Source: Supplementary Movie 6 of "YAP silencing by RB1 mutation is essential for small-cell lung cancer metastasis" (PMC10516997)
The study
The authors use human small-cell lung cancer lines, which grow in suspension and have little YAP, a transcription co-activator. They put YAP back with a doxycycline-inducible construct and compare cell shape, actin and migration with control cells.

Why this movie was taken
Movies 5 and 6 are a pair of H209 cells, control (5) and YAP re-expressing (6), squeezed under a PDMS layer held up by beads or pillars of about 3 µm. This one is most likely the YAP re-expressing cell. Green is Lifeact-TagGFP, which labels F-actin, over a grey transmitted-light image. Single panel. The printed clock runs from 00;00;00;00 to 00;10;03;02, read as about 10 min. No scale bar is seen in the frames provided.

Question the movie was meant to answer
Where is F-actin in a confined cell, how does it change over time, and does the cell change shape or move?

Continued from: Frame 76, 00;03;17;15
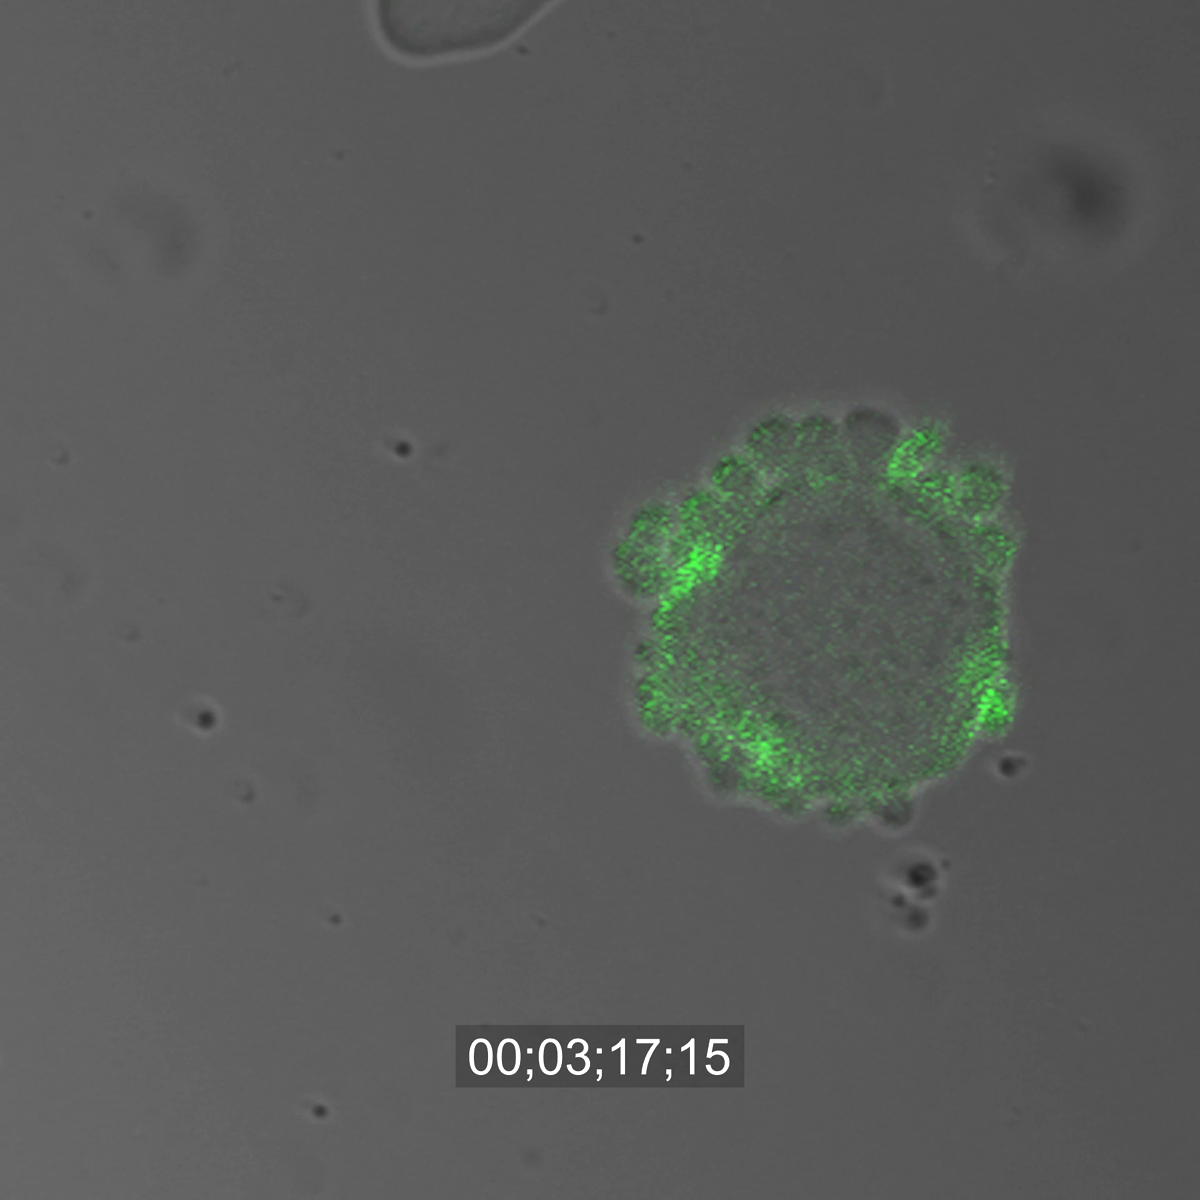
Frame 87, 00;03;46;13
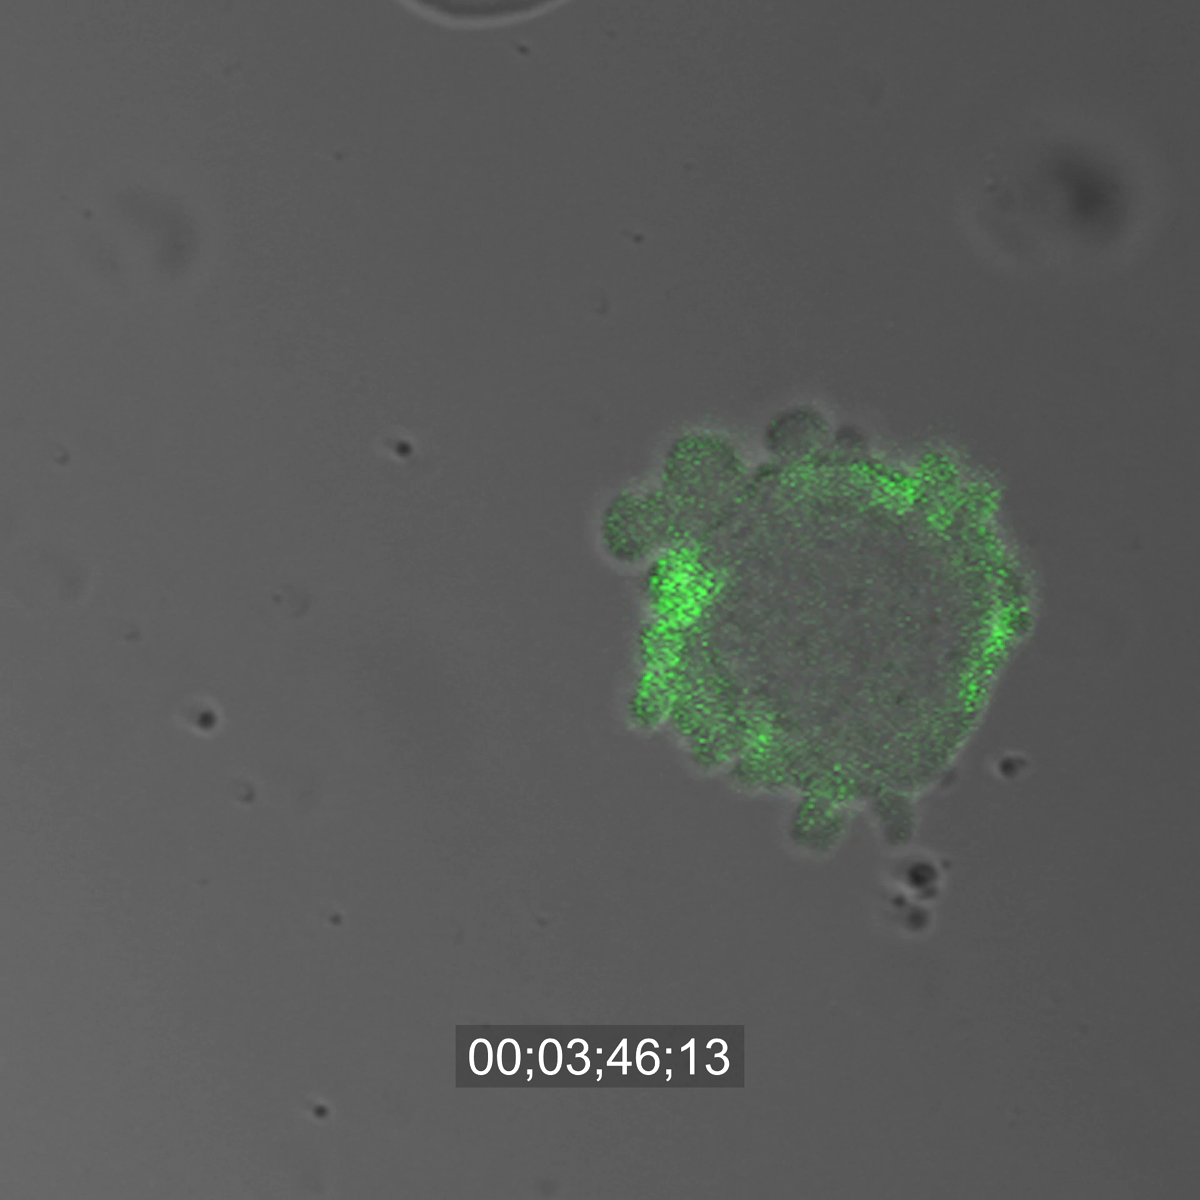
The cell keeps one actin-rich site alive on its left while blebs turn over beside it. The broad upper left lobe is shrinking into the dense patch at its base by 3:28. By 3:41 the patch is larger, so retracting blebs probably feed it with the cortex they have just built, and a large, rounded Lifeact-poor bleb has burst out beside it by that same image. By 3:46 that bleb contains F-actin, about half the rim's level, and a second adjoins it, perhaps budding through its young cortex. The patch has lasted since about 2:59 and now extends down the left flank as filled blebs flatten there. It is longer-lived than earlier patches that dispersed within about 10 s, possibly because contraction keeps renewing it.

Elsewhere, dim blebs on the right flank fill and shorten over a persistent F-actin band, and the top row is drawn in before a dim bleb opens there. Two short protrusions emerge at the bottom, one filled and one dim. Despite the stronger left side, the cell body does not travel. The smooth body beyond the cell withdraws further, as a neighbouring cell's bleb might; the migrating control cell in the companion movie has a similar smooth, Lifeact-poor front.

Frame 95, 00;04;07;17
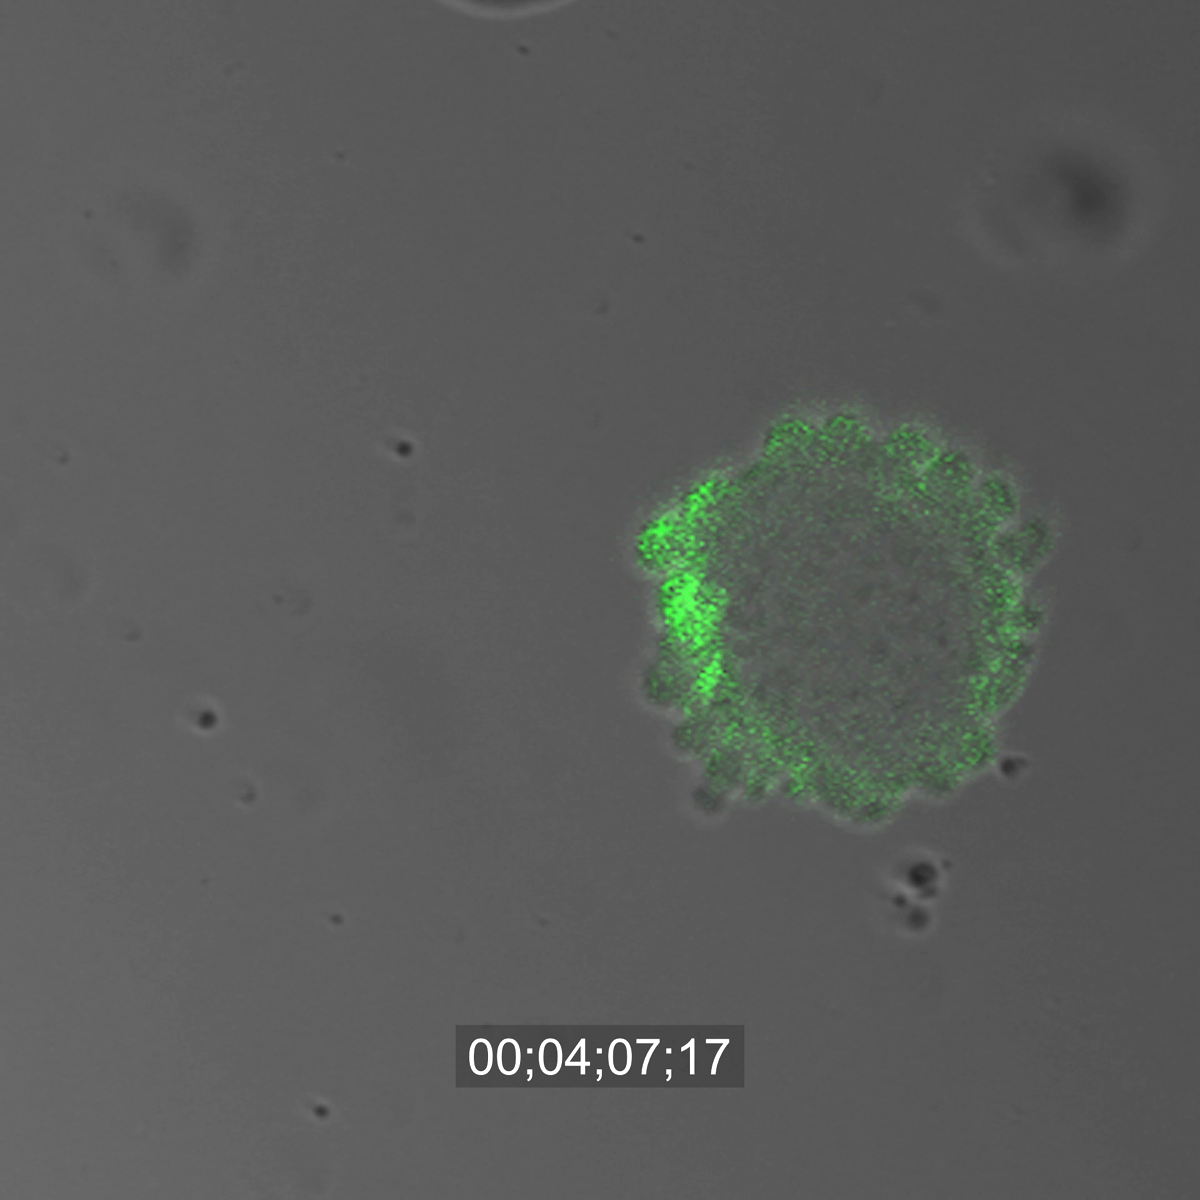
The cell now concentrates its F-actin along the left flank while the rest of its edge breaks into small blebs. The two large upper left blebs refill to nearly the rim's Lifeact level by 3:56 yet are still expanded, then collapse by 4:07 into a dense wedge that extends the left band upward. Cortex rebuilding thus comes before retraction here, and retracting blebs again seem to feed the site, although new actin assembly there could also contribute. Part of the band has now lasted over a minute. Its lower end lies inside a new Lifeact-poor bleb, so membrane probably lifts off even this dense cortex.

Opposite it, the right-flank band thins by 3:56 and is diffuse by 4:07, with short blebs all along it. The long bottom protrusions are also drawn in, leaving the cell rounder. In other confined cells, such as Dictyostelium, a stiff actin cortex forms the contractile rear (PMC4598863), but that role is a guess here. The F-actin is centred about a fifth of a cell radius off the cell's middle, against about half a radius in the migrating control cell of the companion movie. Blebs still open around the edge, and the cell body does not clearly travel.

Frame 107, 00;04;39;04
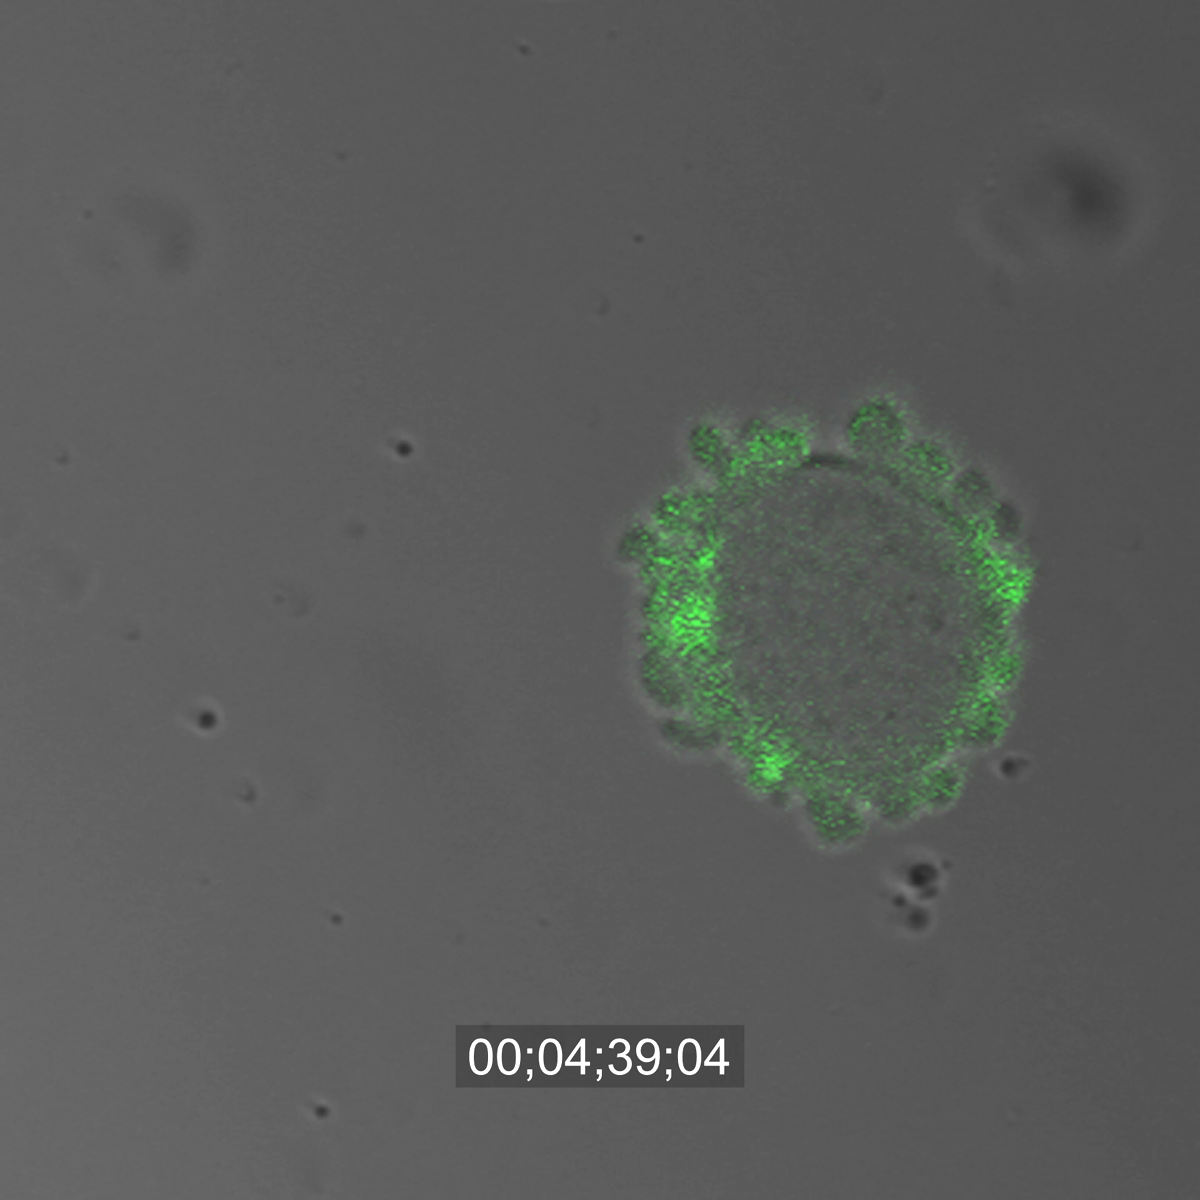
The cell loosens its left-sided F-actin band and spreads cortex somewhat more evenly around its edge, but the left remains its densest side. By 4:18 the two-part dense wedge has been drawn into one compact rim band, with dim blebs just above it. By 4:28 the band splits into two patches and lies inside a row of blebs that already hold F-actin. Membrane has probably lifted off here too, with new cortex forming outside. By 4:39 the upper patch has become diffuse, as expected if old cortex is being dismantled or has relaxed, while the lower one stays dense. The asymmetry falls by about a third within some 20 s. A contractile rear that drove migration should hold, so that guess weakens.

On the right flank, a pointed protrusion present by 4:18 gains F-actin, then condenses into a dense patch by 4:39, and a lower left lobe shrinks to a bright knot; both fit contraction of rebuilt cortex. At the top, blebs separate around a Lifeact-poor stretch where the actin-poor centre, probably the nucleus, lies close to the cell edge. The cell body does not clearly travel.

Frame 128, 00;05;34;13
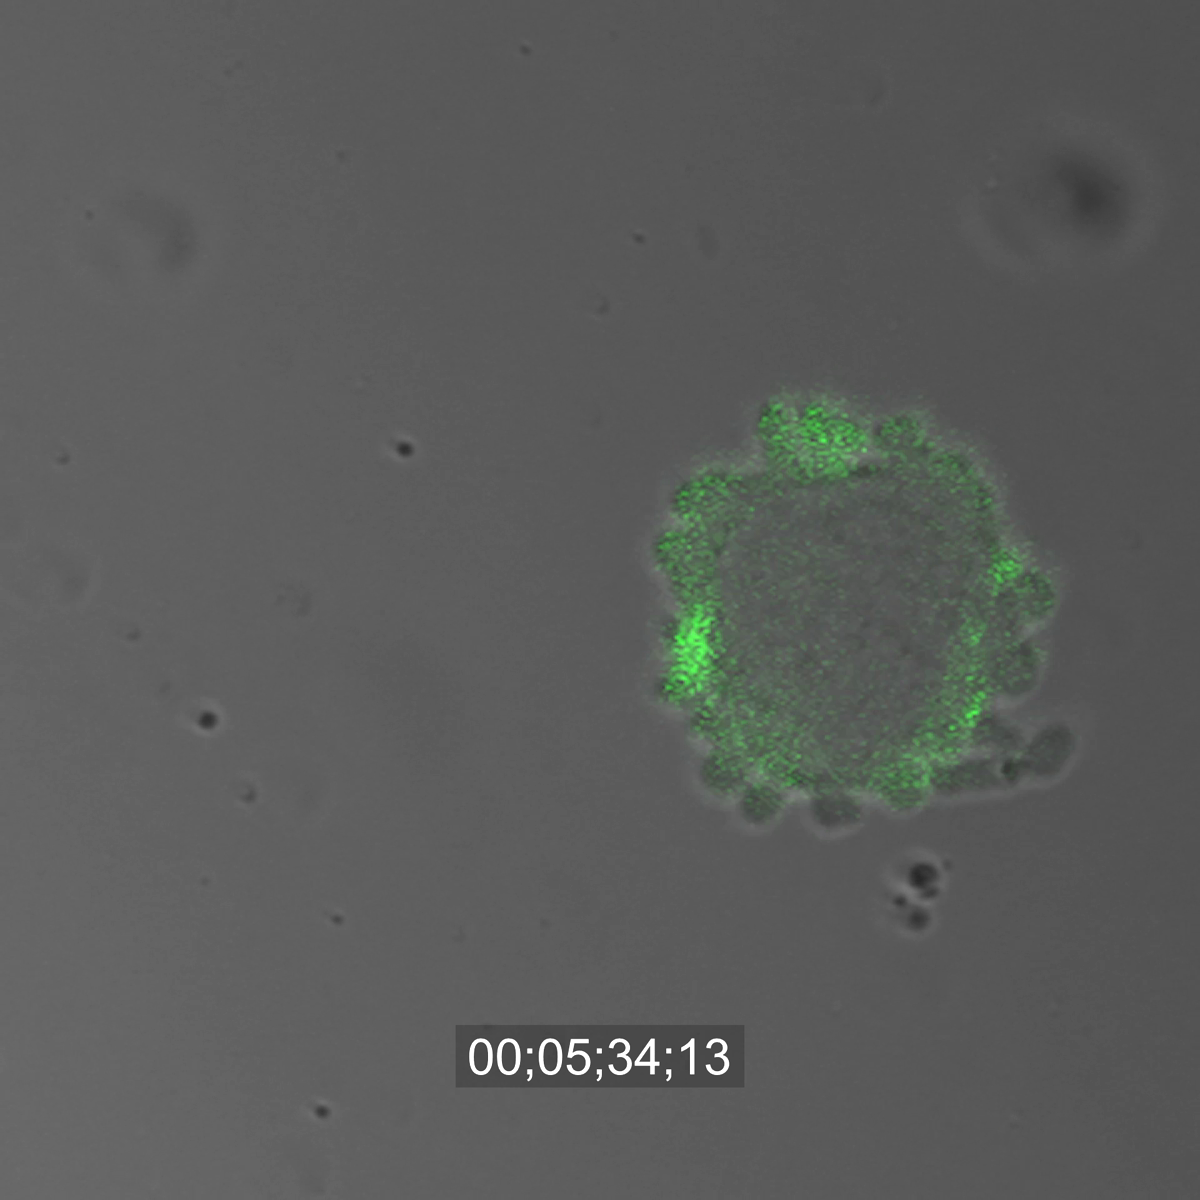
The cell keeps its left F-actin site while releasing blebs along the opposite flank. The patch stays dense throughout as filled blebs outside it are drawn in, and by 5:34 it is a compact band at a nearly smooth edge. Retracting cortex probably still feeds it. It is not fixed in place: since about 3:00 it has crept roughly 40° round the rim, from the upper left shoulder to the lower left flank. Cortical flow along the edge, or gain of cortex at one end and loss at the other, could do this.

The right-flank patch disperses by 4:49, but a new narrow F-actin band lines a fairly smooth edge there by 5:26. By 5:34 a row of Lifeact-poor blebs bulges outside this band, which remains although patchier; membrane has probably lifted off contracted cortex. From the lower right, a short dim protrusion at 5:26 becomes a long, lobed, Lifeact-poor tube, growing faster than cortex is rebuilt inside it.

At the top, a dim bleb beyond a filled one at 5:05 gives way to an actin-filled protrusion by 5:16, which then shortens and brightens. With F-actin also on the right and top, the left bias is now modest, and the cell body does not clearly travel.

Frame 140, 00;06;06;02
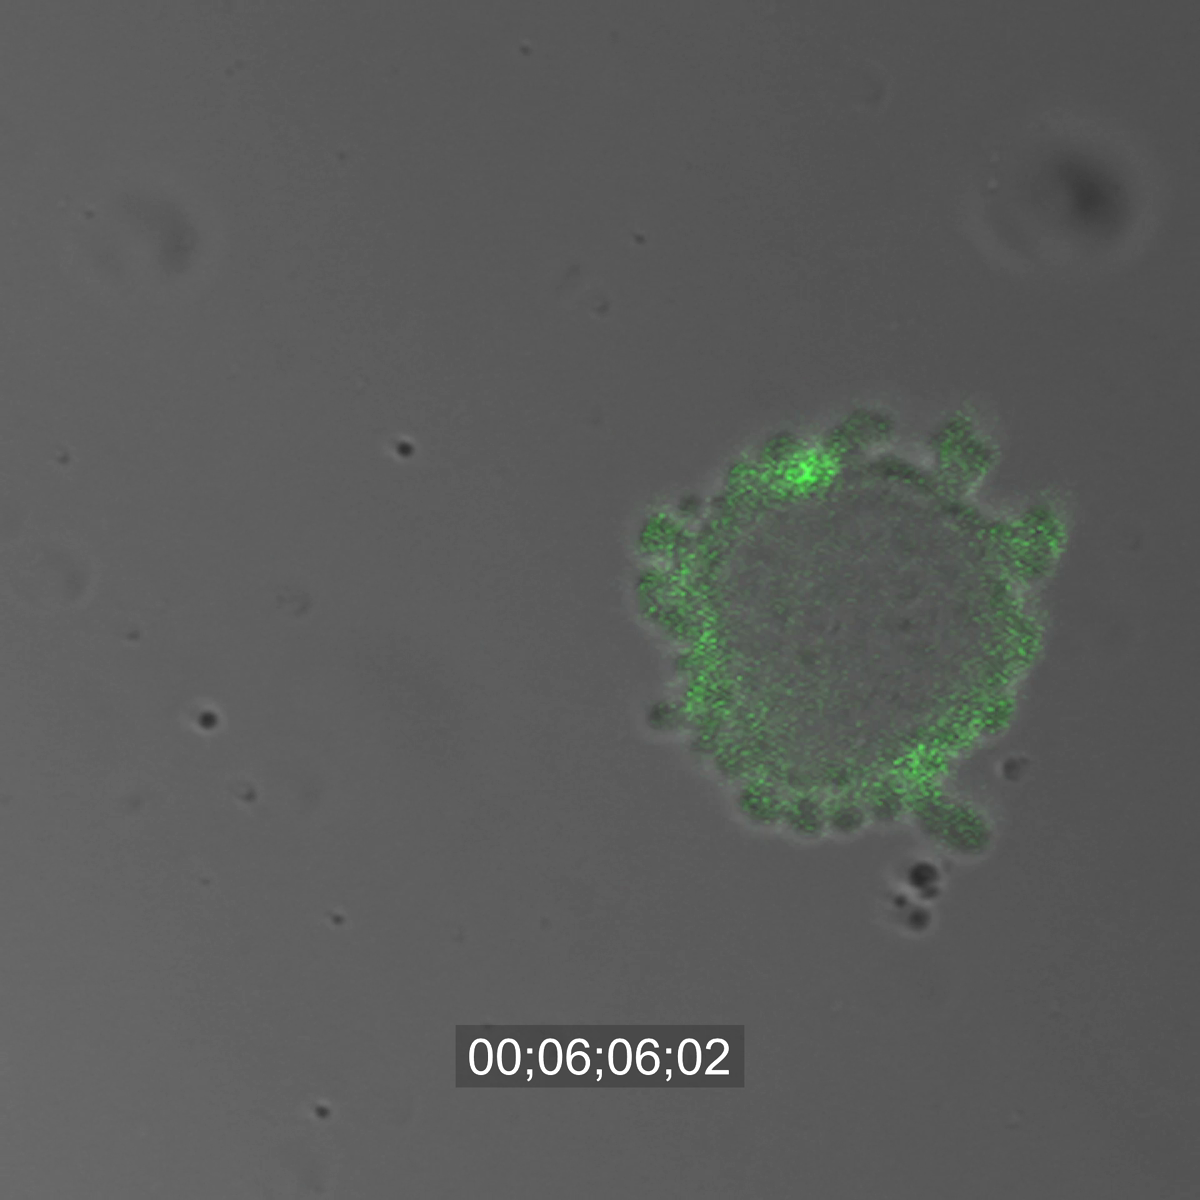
The cell finally dismantles its left F-actin site, about three minutes after it appeared, and new blebs replace it. By 5:44 the patch, still dense, lies inside Lifeact-poor blebs; by 5:55 it is diffuse, and by 6:06 those blebs have mostly gained F-actin. Membrane detachment probably cut off the supply of retracting cortex that I suggested was feeding the patch. The right-flank band also fades, leaving little left-right contrast. The top protrusion instead contracts into a dense patch.

Along the upper right, a dim bleb fills and lengthens, then another opens nearer the top and fills, and a third opens beside the top patch. This suggests neighbouring weak spots giving way in turn, though only locally.

The lower right tube rebuilds its cortex slowly while it shortens over a dense F-actin root. It holds a tenth of the rim's Lifeact at 5:34, about a third by 5:55 and half by 6:06, whereas rounded blebs mostly get that far in one 10 s step. It also swings about its root toward the bottom, away from a small body it had grown past. That body was there from the start, so it is debris rather than a fragment shed by this tube. The cell body still does not clearly travel.

